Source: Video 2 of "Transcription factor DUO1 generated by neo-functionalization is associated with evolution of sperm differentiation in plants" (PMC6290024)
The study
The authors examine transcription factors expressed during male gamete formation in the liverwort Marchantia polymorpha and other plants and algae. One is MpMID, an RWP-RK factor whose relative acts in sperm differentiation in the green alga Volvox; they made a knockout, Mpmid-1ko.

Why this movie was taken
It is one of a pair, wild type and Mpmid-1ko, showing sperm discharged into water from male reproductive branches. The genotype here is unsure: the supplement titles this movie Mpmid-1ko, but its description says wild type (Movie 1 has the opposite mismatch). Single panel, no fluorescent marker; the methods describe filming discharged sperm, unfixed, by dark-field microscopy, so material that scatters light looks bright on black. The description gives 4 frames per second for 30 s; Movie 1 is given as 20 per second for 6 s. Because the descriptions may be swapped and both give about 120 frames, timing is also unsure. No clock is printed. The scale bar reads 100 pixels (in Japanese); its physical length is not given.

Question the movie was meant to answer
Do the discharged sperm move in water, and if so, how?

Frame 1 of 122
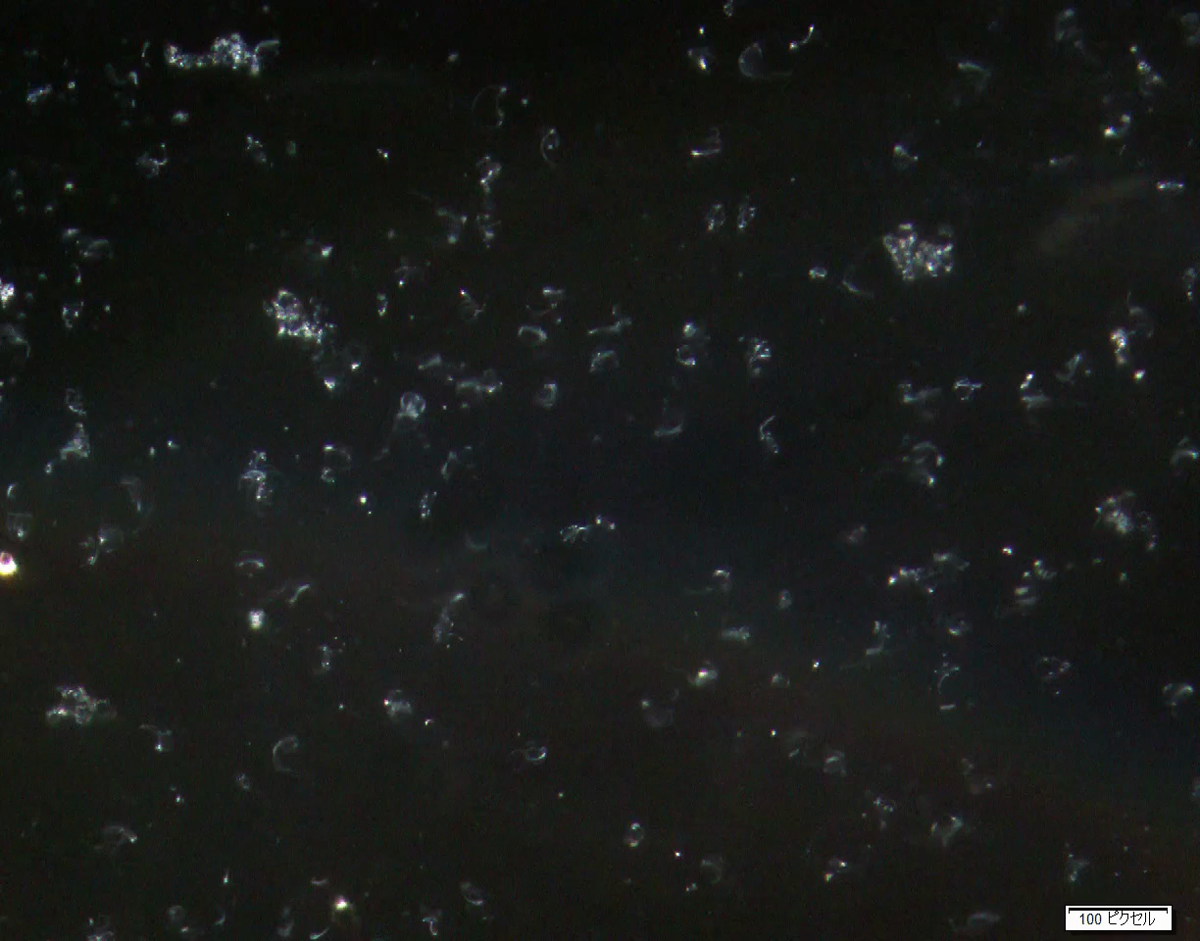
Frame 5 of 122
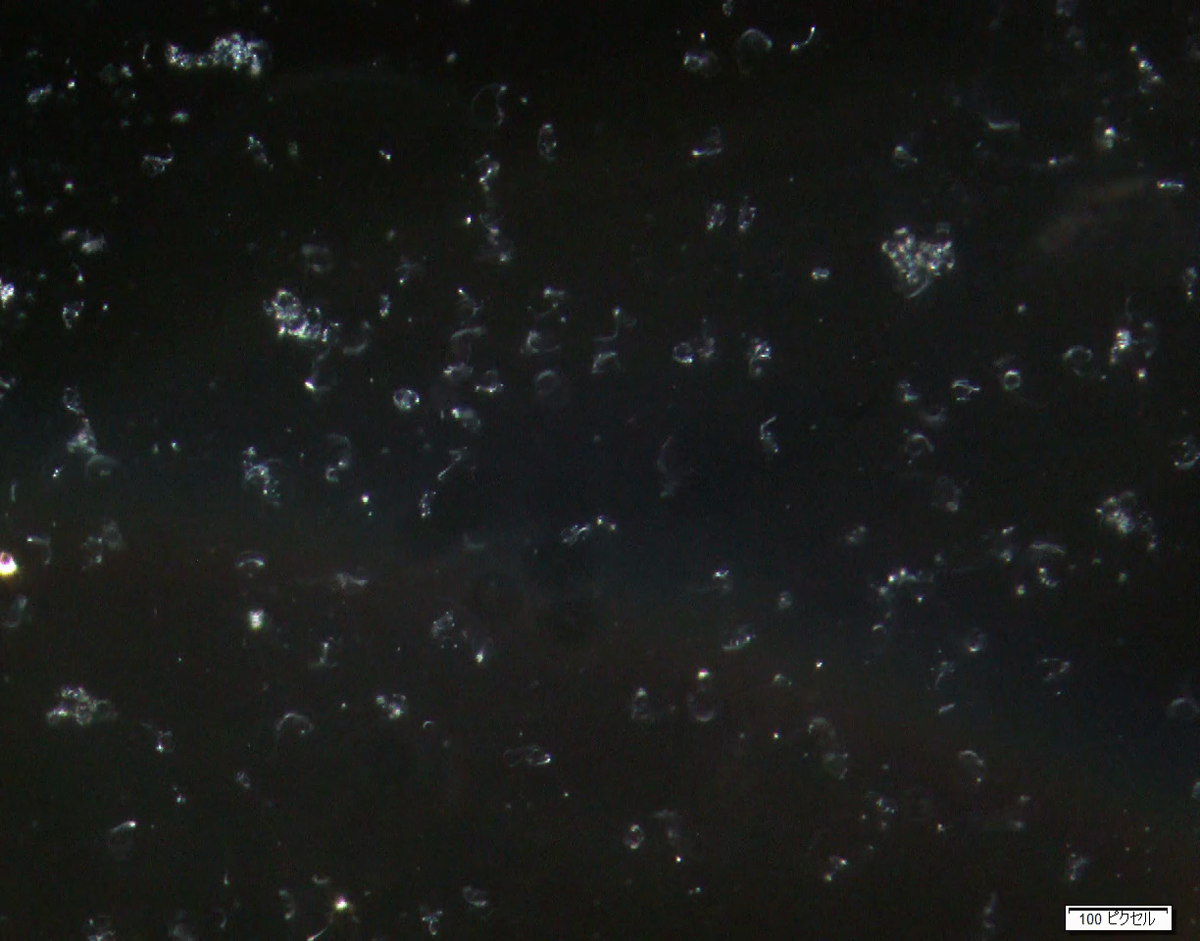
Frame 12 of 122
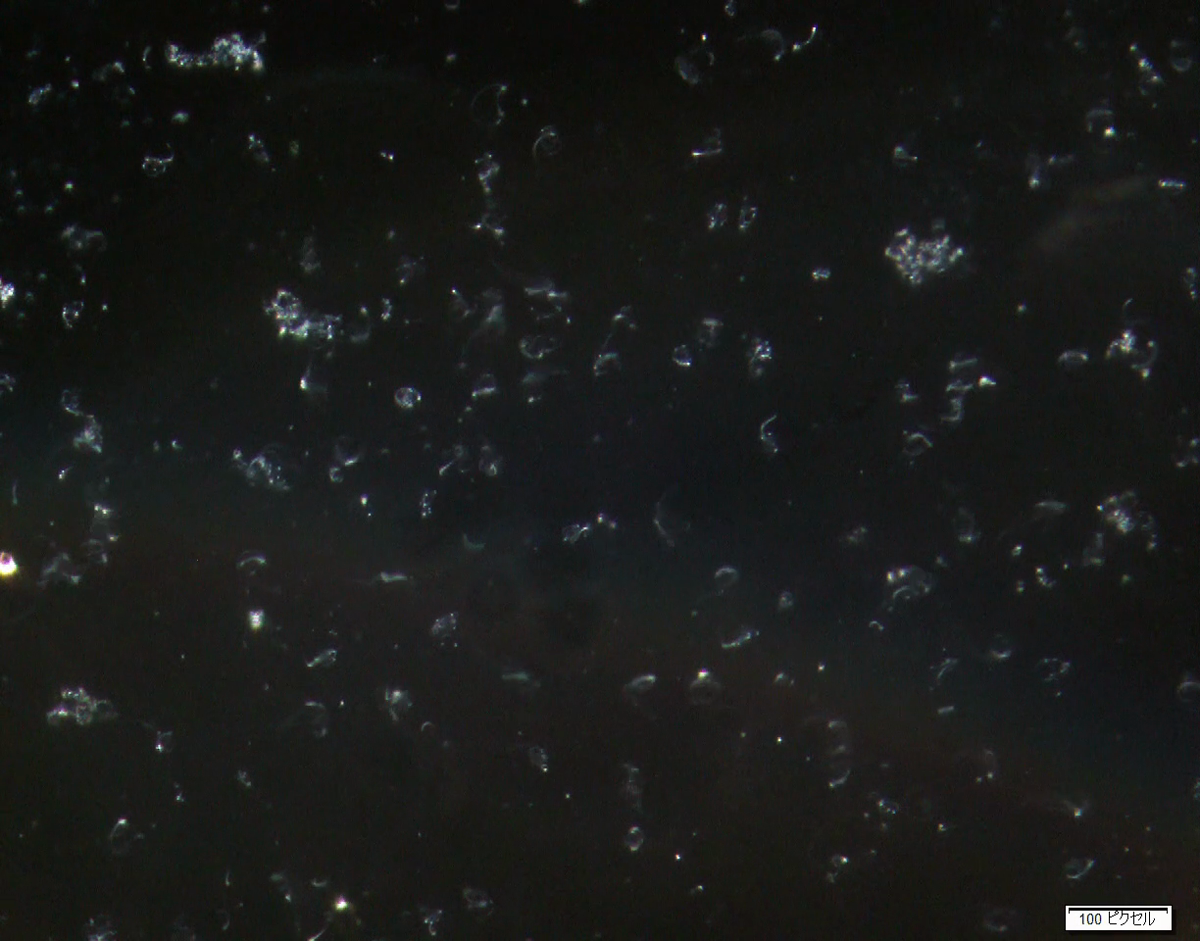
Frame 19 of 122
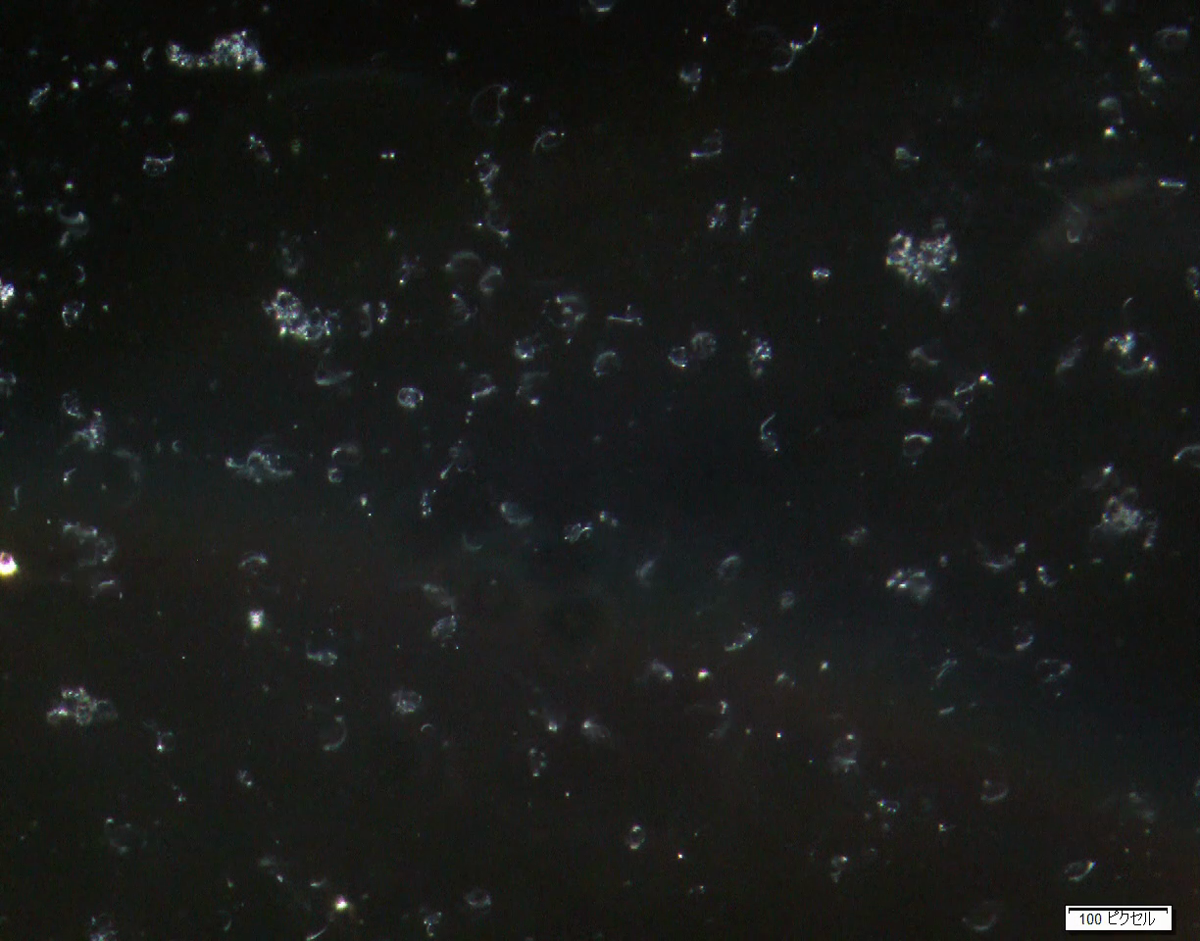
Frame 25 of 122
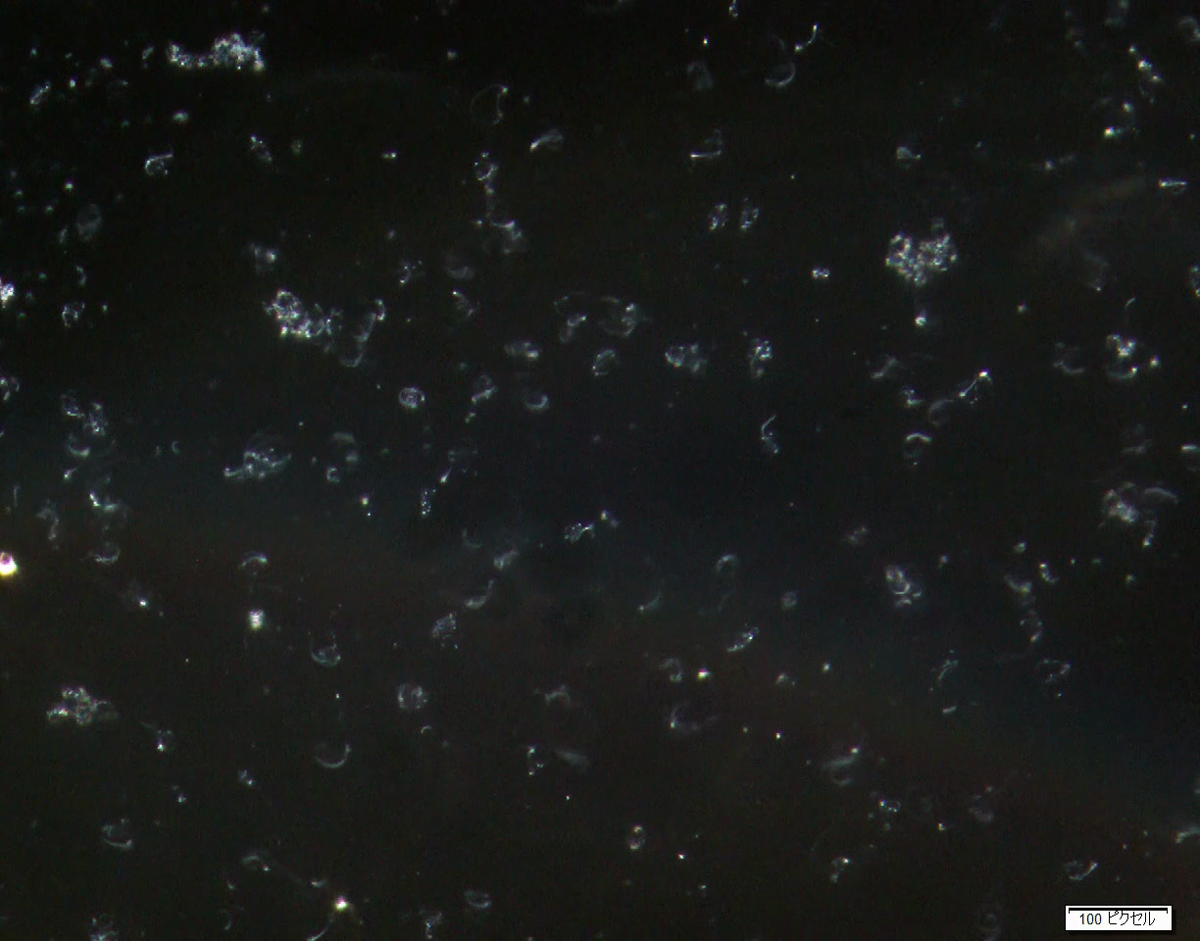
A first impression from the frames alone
A hook-shaped sperm that looked inert for most of the movie changes shape near the end. Seen: the hook keeps nearly the same outline and position from frame 1 to about frame 108. From about frame 112 it broadens, and at 115 to 122 it looks like a brighter crescent and then a hazy ring in the same place. The notes call this cell unchanging and possibly immotile. Inference: a quiescent or stuck sperm may have started beating or come partly loose. If so, still cells are not all dead or immature, and counts of motile sperm depend on when they are made. The main alternative is a free sperm arriving and overlapping it.

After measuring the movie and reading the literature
A stuck liverwort sperm suddenly changes shape
One liverwort sperm that lay almost still for 111 of 122 movie frames changed shape within about two frames, with no other sperm seen arriving, possibly because a live cell held on the glass came partly loose, though this could not be tested.

What matters most was not testable: whether the hook cell was alive, was stuck to glass, or began to beat. The account below concerns one cell.

Sperm in this movie either swim or lie nearly still: 69% of object-containing pixels barely change between frames, against 22% in Movie 1. The hook is a still one, a bent rod ending in bright dots. For 111 frames it keeps this form while drifting about 7 px. Between frames 111 and 113 the rod becomes a thick crescent, then a loop, then a hazy ring. Frame-to-frame correlation drops from a mean of 0.978 to 0.69, while neighbours do not change. The step is not at a codec refresh. The first reader's observation is right.

Did another sperm arrive? That is the usual cause here: nearly all abrupt changes of still objects coincide with a visible swimmer, including one on the granular cell above the hook. At the hook the surroundings are empty, and the nearest swimmer is 100 px away when movers rarely step more than 18 px. The old outline loses 29-47% of its light, against 10-25% when a swimmer passes over a still cell, though a swimmer that displaces a cell also causes such loss. Arrival in the plane is therefore unlikely; arrival along the viewing axis is less firmly excluded.

I favour partial release of a live, loosely held sperm, at about 55%, with true restart of beating at 10%. Evidence against must be set beside this: after the step the shape is nearly steady for six frames, which a passive snap would also give, and the image blurs and brightens, which a cell from another depth would give.

How common is it? Of 132 still sites, 83 are sperm-sized or larger; of 36 abrupt changes, all viewed, 2 are clear in-place changes of sperm-like cells (the hook, and one at 158,162 in frames 21-22) and 1 is weak, beside a codec refresh. Movie 1 gave 0 of 12, with too few still sperm to count as a control.

The paper uses the movies to support fertile Mpmid-1ko males and plots motile fractions of other lines from other recordings; I saw no mention of such switching. Intermittent adhesion to glass is known in mouse sperm and a biflagellate alga. I found no bryophyte account in limited searches. The finding is real but small. It does not show that motility counts are biased and, with genotype unsure, says nothing about MpMID.

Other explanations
1. Passive event in a dead or inactive cell (elastic snap, flow, tilt out of focus): about 20%. For: one fast step, then near-steady shape at 113-119; sharpness drops. Against: neighbours unaffected, change resumes at 119-122. Not excluded.
2. A sperm descends along the viewing axis onto the hook: about 10%. For: light rises about 15-30%, image becomes hazier. Against: no blur beforehand, old outline lost rather than kept; a newcomer could still have displaced it.
3. A sperm arrives in the plane and overlaps: about 4%. For: arrivals are the commonest cause of such changes here. Against: ring empty, swimmers too far. Arrivals that do occur are plainly visible, for example on the granular cell at 96-104.
4. Codec, focus or stage artefact: under 1%.
5. Trigger by the left-hand swimmer, 100 px away at frame 112: no support.

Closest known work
Nearest: PMC4440731 (opened by keyword): ejaculated mouse sperm adhere continuously or intermittently to glass, and those that break free often re-adhere. Same: stuck-to-free switching on glass. Differs: mammal, head adhesion, hyperactivated.
PMC7582954 (opened by keyword): biflagellate alga Dunaliella self-adheres by its flagella and spontaneously detaches; adhered counts change over 180 min. Differs: vegetative alga, counts.
PMC5424408 (opened by keyword): moss sperm protocols scoring motility and viability separately, so 'still is not dead' is already practice; no switching in passages read.
PMC8115329 (opened by keyword): CAPE likely involved in Marchantia sperm motility; no switching in passages read.
PMC4667638 (abstract only): intermittent surface swimming in mammalian sperm.
Left as new: only that 1 hook (and 1 similar cell) in a liverwort sample shows it. No bryophyte report was found in the searches made.

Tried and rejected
The first scan (214 hits) mainly found swimmers passing still objects in the 48 strips viewed. It was replaced by an object-centred test with a ring check. At first only the 14 quietest of its 36 hits were viewed; the other 22 were then viewed and nearly all show a swimmer passing or touching, with one apparent exception that is a dot (106,307). None adds a clear in-place sperm case.
The lost-light test first used an 8 px search that hit its limit, giving up to 55%; the 16 px search gives up to 47%. The granular-cell arrival also loses 20-57%, so lost outline alone does not exclude an arrival that displaces the cell; the empty ring is needed too.
Rigid shift-and-rotation matching fails after the event (fit 0.60-0.76). No beat frequency was attempted: frame rate uncertain, flagella unresolved.

